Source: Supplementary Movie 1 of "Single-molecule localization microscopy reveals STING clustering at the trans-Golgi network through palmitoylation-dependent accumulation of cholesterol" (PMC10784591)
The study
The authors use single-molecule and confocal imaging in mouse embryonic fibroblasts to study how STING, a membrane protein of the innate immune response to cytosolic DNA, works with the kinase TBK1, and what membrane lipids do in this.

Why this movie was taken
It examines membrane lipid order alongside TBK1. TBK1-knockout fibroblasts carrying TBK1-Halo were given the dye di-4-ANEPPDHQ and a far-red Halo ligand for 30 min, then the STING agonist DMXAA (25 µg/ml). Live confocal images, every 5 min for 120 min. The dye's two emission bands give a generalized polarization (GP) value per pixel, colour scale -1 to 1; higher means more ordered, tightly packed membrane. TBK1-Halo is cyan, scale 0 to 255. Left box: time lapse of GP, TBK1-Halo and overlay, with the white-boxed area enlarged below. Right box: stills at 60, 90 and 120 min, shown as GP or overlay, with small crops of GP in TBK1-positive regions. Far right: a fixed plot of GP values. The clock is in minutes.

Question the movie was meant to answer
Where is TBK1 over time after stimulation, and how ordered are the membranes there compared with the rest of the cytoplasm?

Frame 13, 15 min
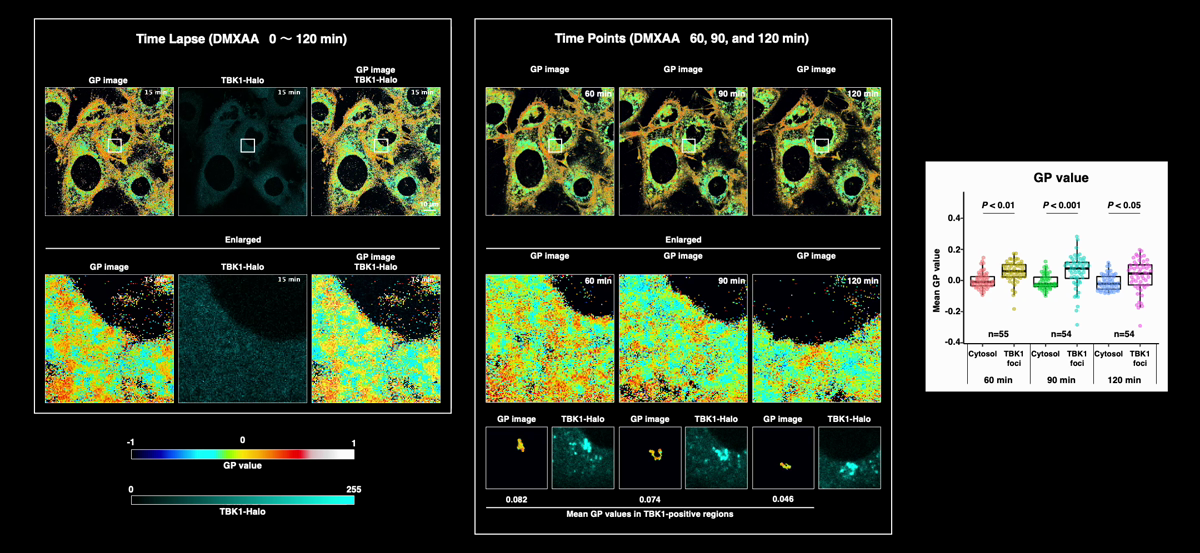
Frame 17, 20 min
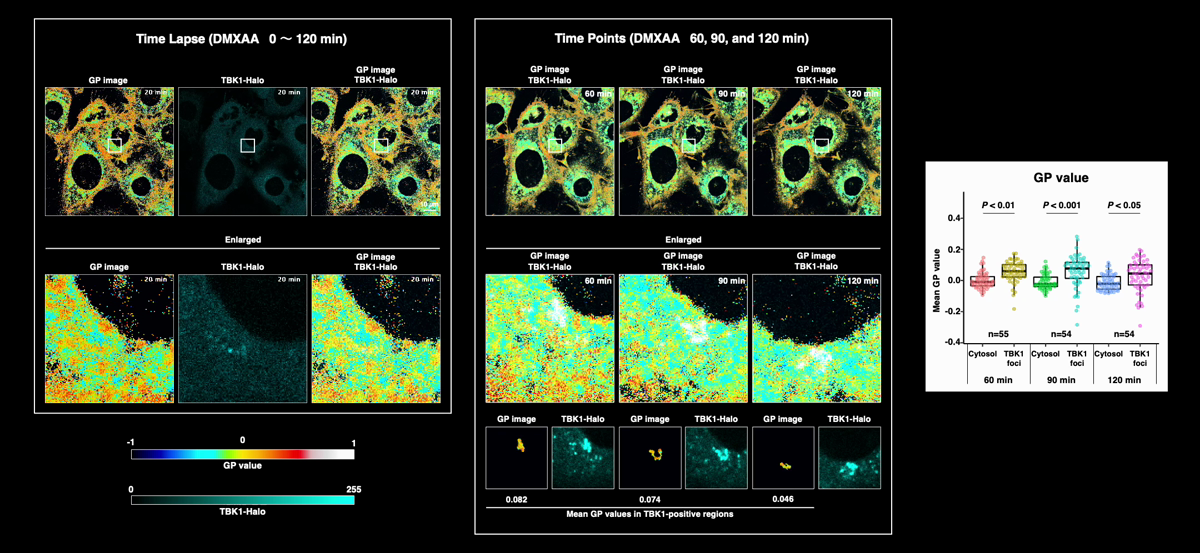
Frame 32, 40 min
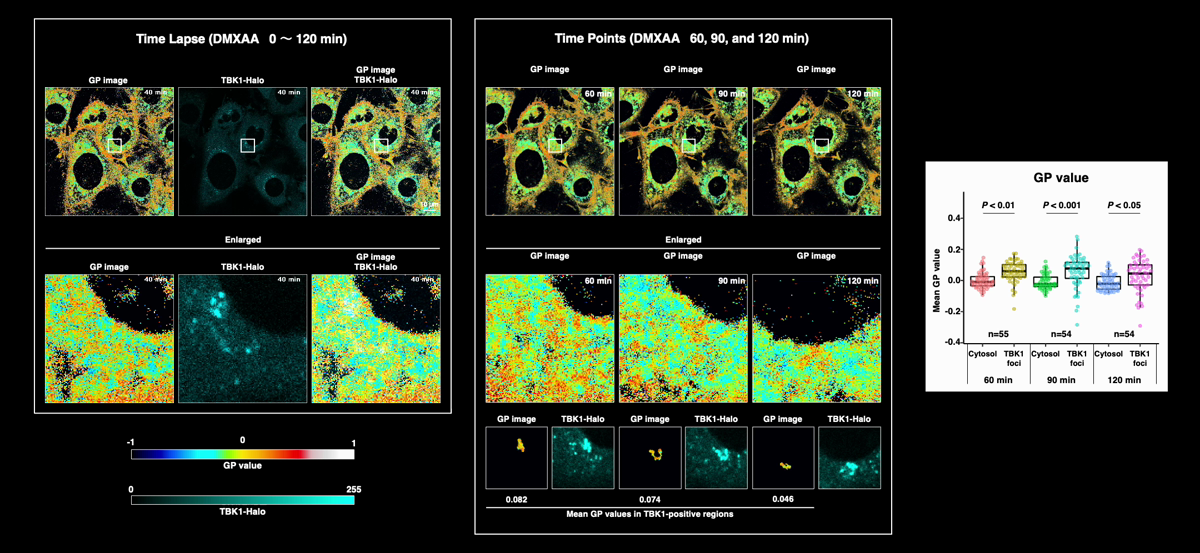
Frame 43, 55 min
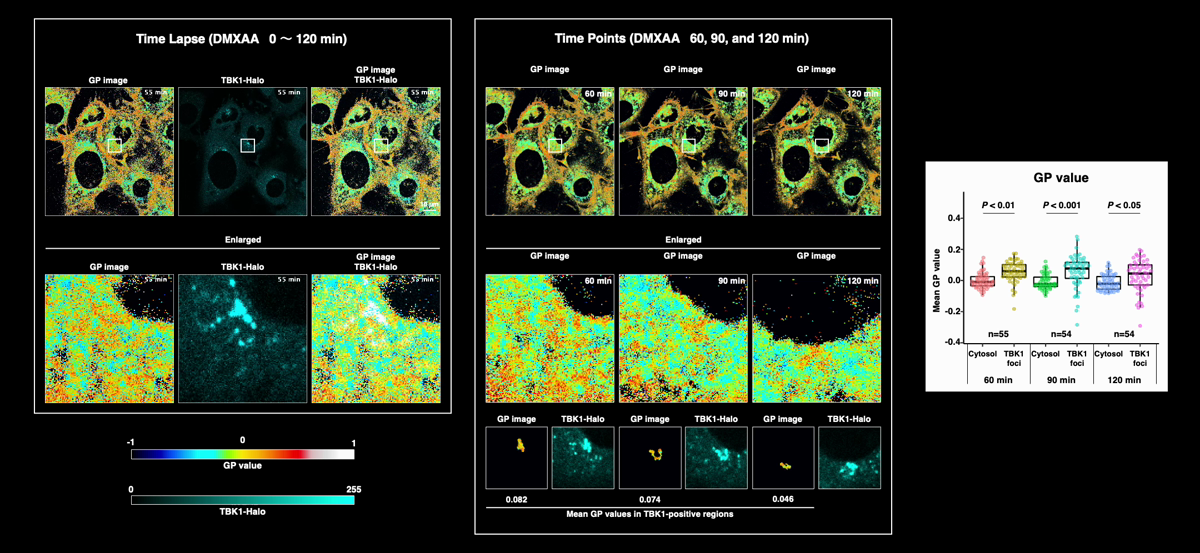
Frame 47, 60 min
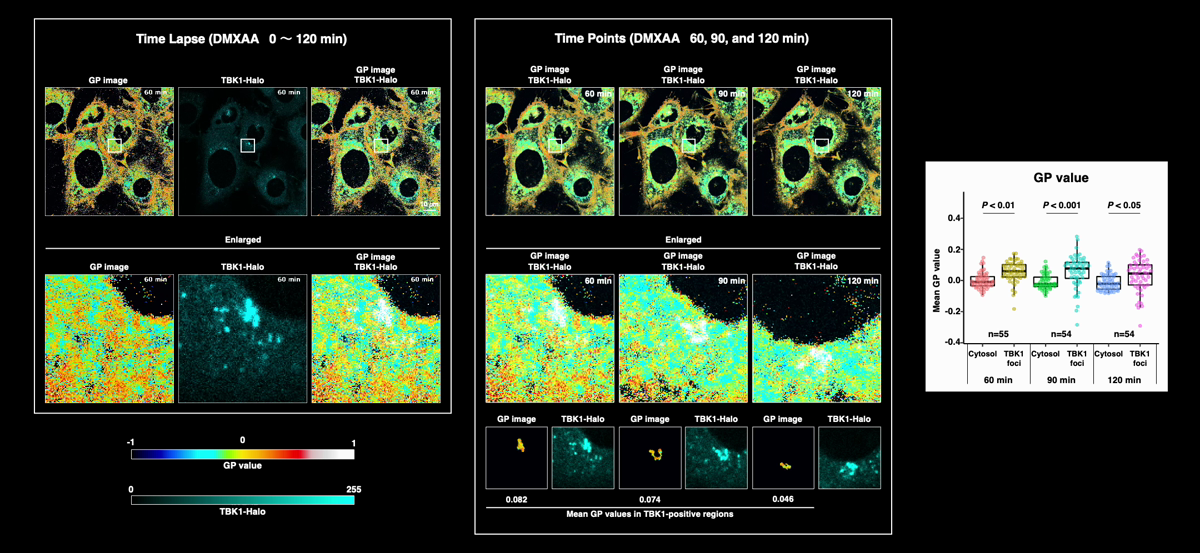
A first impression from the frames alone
TBK1 foci precede the visible ordered patch by about half an hour. Seen: TBK1 puncta appear at 20 min and form an arc by 30 min, but no higher-GP patch can be matched to them until about 50 min, when most of the signal lies in one compact mass. Established: trans-Golgi membrane is already richer in cholesterol and sphingomyelin than ER. Inference: STING/TBK1 clustering or compartment compaction may build or concentrate ordered membrane, rather than TBK1 simply landing on pre-existing order. The simplest alternative is detection: early foci are too small to average out pixel noise in GP, and surrounding GP is also higher early on.

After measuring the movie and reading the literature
Early TBK1 spots already sit on ordered membrane
In one mouse cell followed over time, TBK1 spots appear 20 min after STING is switched on and, averaged over 20–45 min, already sit on membrane somewhat more ordered than their surroundings; the excess about doubles at 50 min when the spots pack together, which simple optical dilution of small spots could explain.

Once activated, STING moves to the trans-Golgi network and gathers the kinase TBK1. The first reader saw TBK1 spots at 20 min but an ordered patch only near 50 min, and asked whether order is built after TBK1 arrives. Two tests that this needs cannot be run here: order of the same compartment before TBK1 came, and removal of the proposed cause.

The visible part holds in the one resolved cell. Foci pass threshold first at 20 min and form a mass above 250 px at 50 min. A blind search of the order panel picks that mass out only from 50 min. The overlay is no guide, since cyan on yellow-green turns white.

The lack of early order does not hold. Against cytoplasm equally far from the nucleus, foci pooled over 20–45 min carry a GP excess of 0.085; 3 of 6 early frames are individually significant, all at 35–45 min, with 20–30 min only suggestive (p 0.025). A null that keeps persistent structure agrees, and 27 of 32 early foci are above background, though only 8 of 32 stand out singly. From 50 min the excess is 0.171 in 15 of 15 frames. Early is thus about half of late, 0.30–0.61 over analysis choices.

The doubling is real in these pixels but its cause is untested. Components of about 130 px at 40–45 min give 0.063–0.083; equal areas of the late mass 0.198. Small foci show no time trend, and a model with unchanged order, diluted by confocal blur, predicts a ratio of 0.53 at plausible settings, though a softer 45-to-50-min step than observed. The cytoplasm's GP also falls by about 0.08. I prefer compaction of already ordered trans-Golgi pieces; true build-up remains about one in four.

Against me: brightness-matched pixels still rise; the wide view gives no significant early excess; pre-arrival values disagree, near zero in one registration and 0.036 in another.

The paper plots GP only at 60, 90 and 120 min. Resting Golgi GP of about 0.15 favours pre-existing order, without a cytoplasm value; accessible cholesterol rising after DMXAA in a palmitoylation-dependent way favours build-up, while filipin does not change. The reader's idea is close to the authors' own. TBK1 arrival at 18 min on the TGN is published (PMC10511044). What is new is only the 20–55 min course, from one cell in compressed colour video.

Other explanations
1. Real build-up of order at STING/TBK1 membrane, 20–50 min (about 25%). For: step at matched area, brightness and depth, sharper than the dilution model at realistic settings; fixed sites in the wide view go from about -0.04 at 0 min to 0.09 at 60 min; iD4H at the Rab6 area rises by 60 min DMXAA, blocked by 2-BP and H-151 (Fig. 7i–k). Against: no time trend in small foci; pre-arrival mean 0.036 in the better registration; filipin vs Rab6 correlation not changed by DMXAA.
2. No excess at all until half an hour after TBK1, the literal title (about 4%). Against: checks. For: 20, 25 and 30 min are not individually significant.
3. Constant excess hidden only by pixel noise (about 4%). Against: 129–131 px components about 3 SD below equal areas of late mass. For: only 8 of 32 early foci exceed single-focus noise.
4. Artefact (about 2%). White in the overlay is cyan plus yellow-green, but the excess is in the GP-only panel. Far-red bleed into 620–750 nm would lower GP (inference). Dye uptake into endosomes over 2 h not excluded.

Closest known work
Nearest: PMC10784591 (source, opened): high GP at TBK1 foci from 60 min and palmitoylation-dependent cholesterol accumulation at TGN. Left as new: only the 20–55 min course of GP at foci, in one cell.
PMC10511044 (opened): TBK1 puncta from 18 min DMXAA, on TGN at 20–35 min; no lipid measurement.
PMC8184970 (opened in part): cholesterol and sphingomyelin needed for STING phosphorylation in a cell-free assay; no timing.
PMC13112443 (opened in part): di-4-ANEPPDHQ GP does not track Laurdan across sterols, so GP is not a clean order readout.
PMC4919521, PMC11914254, PMC12190477: abstract openings only; no membrane-order time course in them.

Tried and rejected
Overlay reading (white is additive). Nearest-colour decoding with distance cut lost about half the pixels; replaced. First crop calibration included borders; redone. Global mask-shift null ignored the nuclear GP gradient: under it only 35 and 45 min reach p<0.05 early, and 60 min misses (0.055); replaced by distance-matched and common-offset nulls. Radius-4 blind search missed even the late mass. Pre-arrival GP: two registrations disagree. Wide view too coarse to time the step. Held frames: 25 distinct time points.

